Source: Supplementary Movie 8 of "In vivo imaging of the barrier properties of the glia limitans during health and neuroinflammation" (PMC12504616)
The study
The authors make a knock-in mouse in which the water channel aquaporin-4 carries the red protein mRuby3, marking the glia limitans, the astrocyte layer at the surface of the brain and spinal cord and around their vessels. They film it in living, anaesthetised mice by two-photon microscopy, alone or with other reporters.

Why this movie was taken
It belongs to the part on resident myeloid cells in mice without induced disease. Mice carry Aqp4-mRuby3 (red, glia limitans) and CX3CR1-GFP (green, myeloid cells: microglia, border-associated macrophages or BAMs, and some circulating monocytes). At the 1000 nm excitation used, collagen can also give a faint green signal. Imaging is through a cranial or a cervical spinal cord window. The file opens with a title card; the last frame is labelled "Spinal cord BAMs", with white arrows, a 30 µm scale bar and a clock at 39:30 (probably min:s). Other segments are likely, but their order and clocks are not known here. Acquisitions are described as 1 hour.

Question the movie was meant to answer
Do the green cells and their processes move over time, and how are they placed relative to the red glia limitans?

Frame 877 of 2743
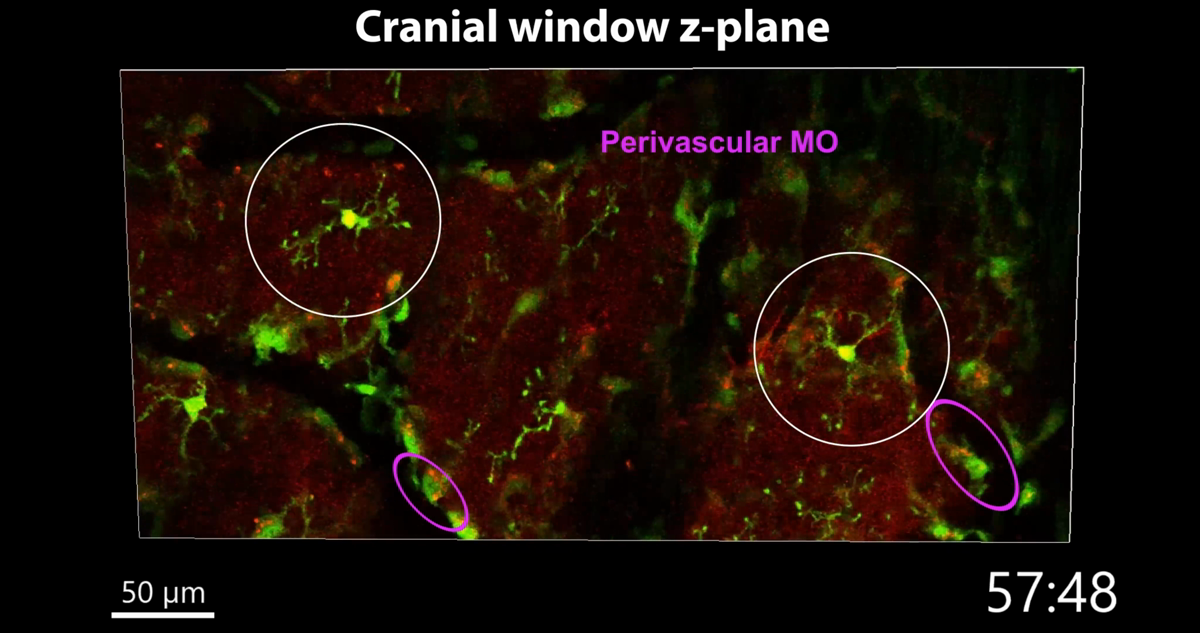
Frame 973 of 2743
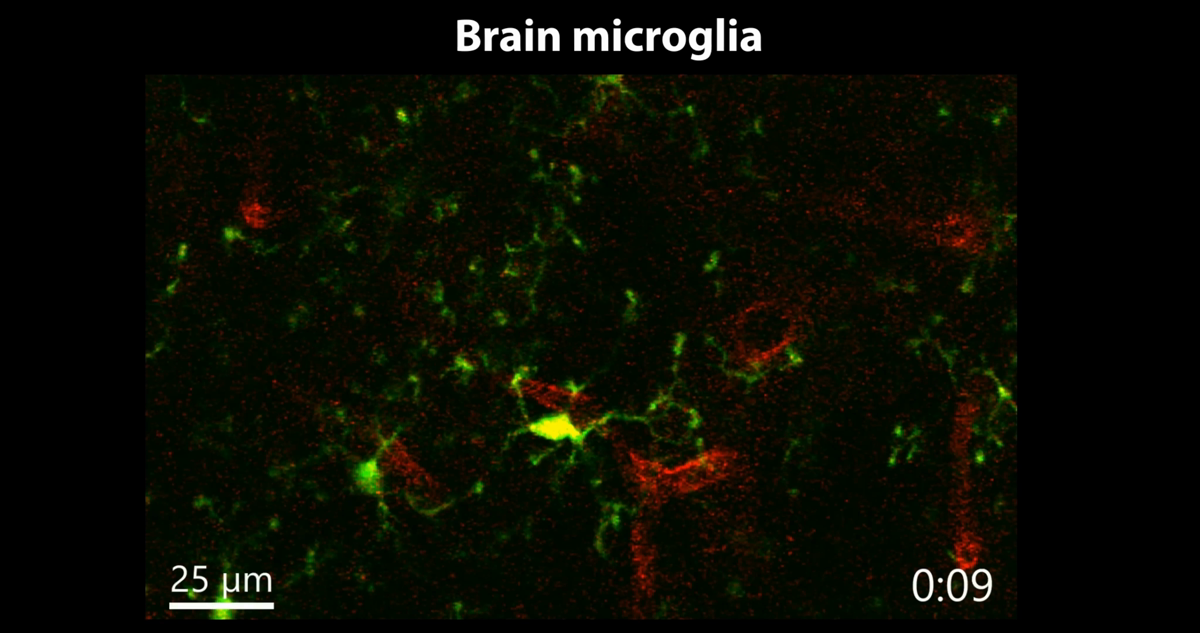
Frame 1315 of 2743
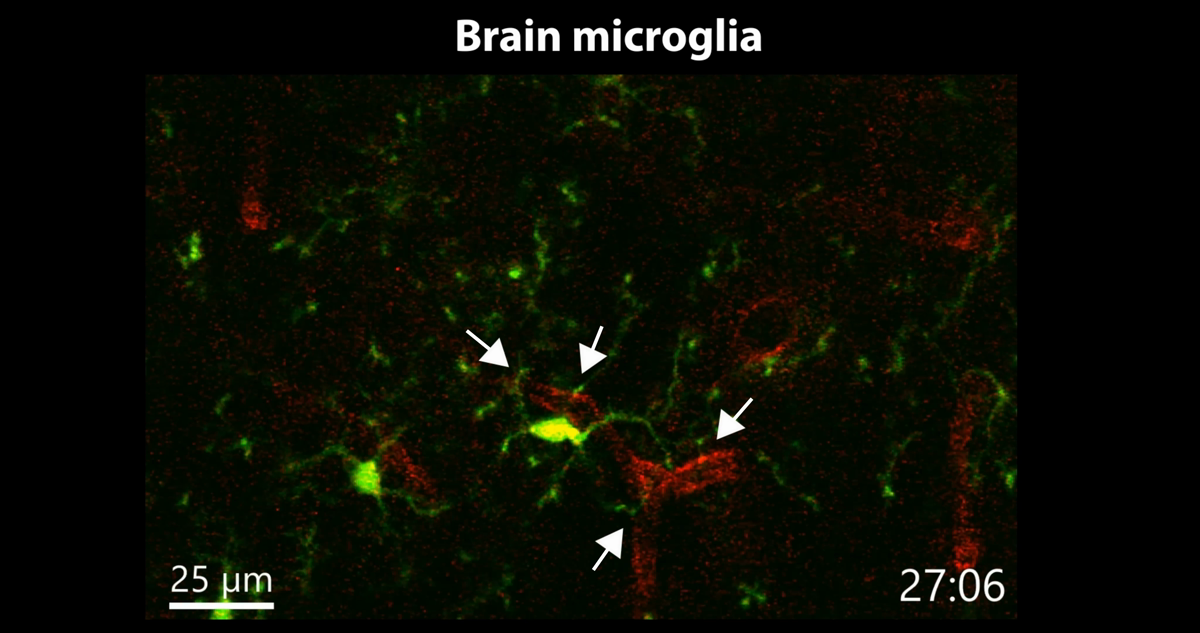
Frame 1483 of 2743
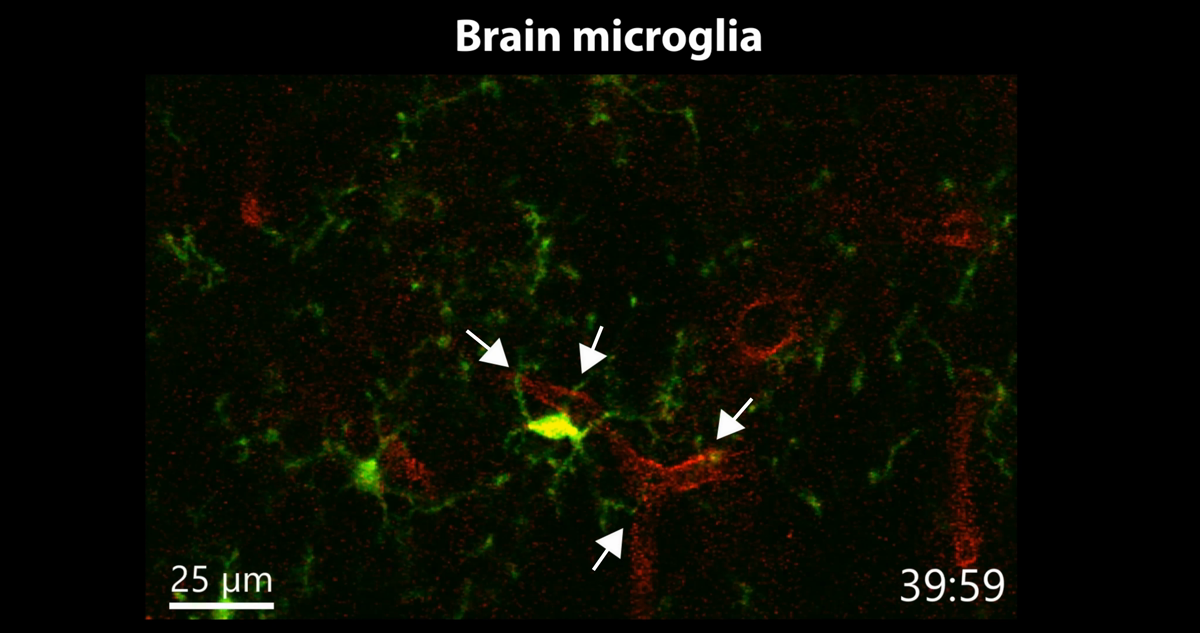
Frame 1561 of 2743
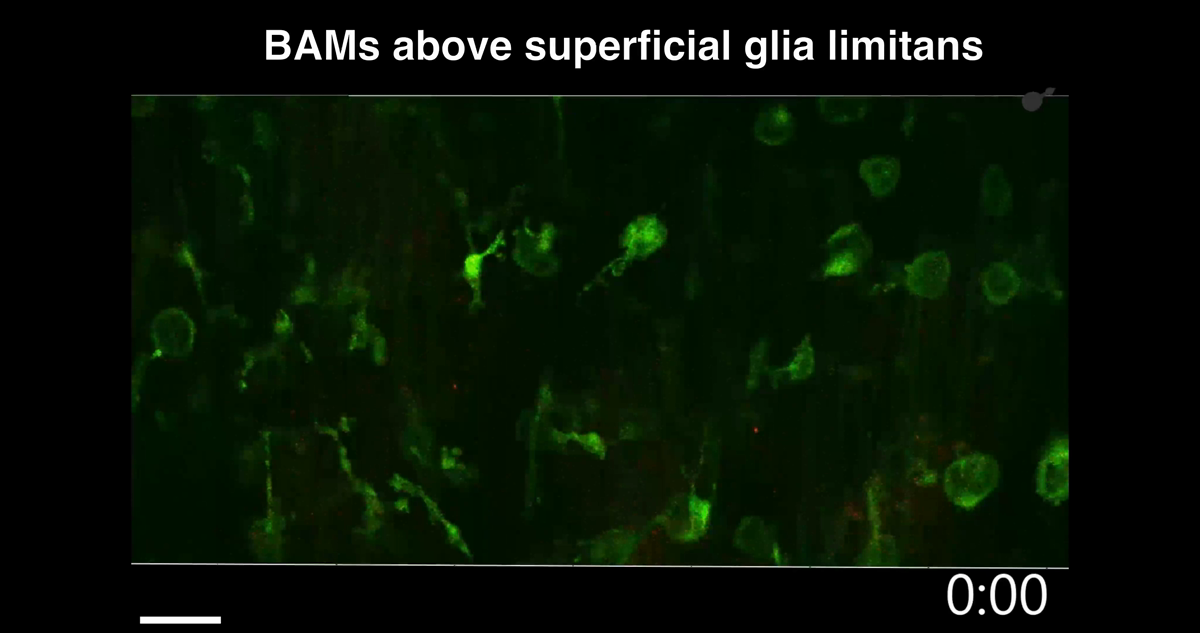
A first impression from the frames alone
One microglia combines long-held contact sites with a brief branch visit on neighbouring capillary sheaths. Seen: the soma and two short processes keep nearly the same positions on the Aqp4-mRuby3 sheath from 0:09 to 39:59. GFP also persists at the arrowed fork-arm and vessel-stem sites. The long branch loops, straightens and sends an offshoot to the crotch of the fork, which leaves after about ten minutes. The vessels stay matched sideways. Known: microglial processes normally turn over within minutes. Inference: a single cell may keep stabilised, perhaps adhesive, footholds on endfeet or basement membrane while other branches patrol. True contact is below optical resolution.

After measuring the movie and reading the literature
No sign this microglia anchors to vessels
One brain immune cell keeps thin arms beside nearby capillaries for 40 minutes while another arm visits for about ten, but many of its arms away from vessels last as long, so this one film gives no evidence of special vessel anchors and is too small to rule out a modest effect.

First, what could not be done: continuous contact, adhesion and mechanism are untested, no other movie allows a repeat, and the same-cell comparison is small. The claim below concerns one microglia in one plane.

The segment follows a bright microglia lying against a capillary with a red astrocyte sheath. It holds 27 genuine images about 93 s apart with sideways drift below 0.2 µm. The described behaviour is there. GFP stays above threshold in 26 of 26 measured images at all four arrowed sites, and an offshoot occupies the crotch of the fork from about 23 to 32 min. Bleed-through is too small to explain this. But the right-hand sheath process loses about 70% of its signal, and the stem process changes shape repeatedly. The sections are 2 µm thick, so nearness is shown and touch is not.

The interpretation needs vessel sites to be held longer than others. On this cell, 8 of 12 near-sheath and 10 of 16 off-sheath sites were held, a difference of 0.04 with an interval from -0.30 to 0.36. Branch ends over the field recur equally near and away from sheaths from 1.5 to 37 min, with differences bounded at about 0.13, although the detector is noisy.

Some measurements lean the other way. Across the whole field, 17 of 27 near-vessel sites were held against 47 of 137 elsewhere (p=0.009). Both cell bodies in the plane sit beside vessels, which confounds this. Away from them the lean persists, 5 of 10 against 29 of 106, but is not significant (p=0.15; shift-null p=0.16). The second cell gives 4 of 5 against 8 of 16 (p=0.34). A modest vessel effect is therefore not excluded.

The simplest account is a capillary-associated microglia whose soma and main branches are stable while finer branches move. Whether the fork-arm and stem signals are one process or successive visits cannot be settled.

The paper shows this cell in Fig. 7e with two of the contacts marked, and its text and legend describe dynamic scanning and contacts; I found no dwell times, and the supplement searches found no entry on this experiment. In print, Bisht et al. describe stable capillary-associated somata, and Császár et al., the nearest, report 5-15 min vessel contacts with frequent return to the same sites. The ten-minute visit fits that; the 40-minute sites are longer but are matched by off-vessel sites on the same cell. Process-end dwell times over many cells, in three dimensions and at faster sampling, would settle it.

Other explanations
(1) Vessel-specific adhesive footholds. For: 4/4 arrowed sites occupied for 40 min (sites the authors chose to arrow); stem process keeps its end near one place by eye while its shaft reshapes; near-vessel lean in several comparisons. Against: no same-cell or branch-end difference detected. About 12%; a modest effect is not excluded.
(2) Successive processes re-contacting the same place between images. For: Császár et al. report 5-15 min mean contacts with frequent re-contact at the same sites; shape changes at the stem. Against: the left sheath process looks like one branch in every image. Unsettled at 93 s sampling for fork arm and stem; about 35% for at least one site, and compatible with the main explanation.
(3) Projection: processes pass above or below the sheath within a 2 µm section. Not excluded at any single site.
(4) Drift, repeated images or bleed-through: excluded as the cause.

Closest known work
Nearest: PMC8932534 (Császár 2022, passages opened). Same: in vivo process contacts along the vascular tree, mean lifetime 5-15 min, frequent re-contact of the same sites, specific sites proposed. Differs: here four sites on one cell appear occupied for 40 min. Left as new: only that single-cell description, and it is not shown to be continuous contact or special to vessels.
PMC8421455 (Bisht 2021, passages opened): about 30% of microglia are capillary-associated with stable somata; process contacts called transient; mostly similar to parenchymal microglia. Differs: no per-site process dwell in passages read.
PMC8421408 (commentary, passages opened): summarises Bisht.
PMC6925219 (Haruwaka 2019, passages opened): occasional brief process contacts at baseline; AQP4 marks vessels in fixed tissue.
PMC10217139 (Xingi 2023, passages opened): microglia-vessel contact ratio in vivo, raised after LPS.
PMC10952742 (pericyte-associated microglia): seen in search only.

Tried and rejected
Whole-field pixel persistence by distance from the sheath: higher near vessels (0.56 at 0-1 µm v 0.47 beyond 8 µm at lag 4; shift-null p=0.02). Not accepted as anchoring, because the somas and their stable proximal branches lie beside vessels; not significant beyond 20 µm from both (p=0.16). Peaks pooled from five start frames also favoured vessels (frac >=0.9: 0.58 v 0.34 overall; 0.73 v 0.69 on the central cell; 0.48 v 0.29 elsewhere); replaced by peaks picked once, as pooled ones are not independent. Some off-sheath sites are parts of the same branches as held sites, so branch ends were tested separately; that detector is noisy (only about 0.4 recur after one image), which would blunt a real difference. Ends 2-4 µm from the sheath recur somewhat more at 37 min (0.25 v 0.14 off), not tested further. A literature search for long-held vessel-tethered processes returned nothing relevant.

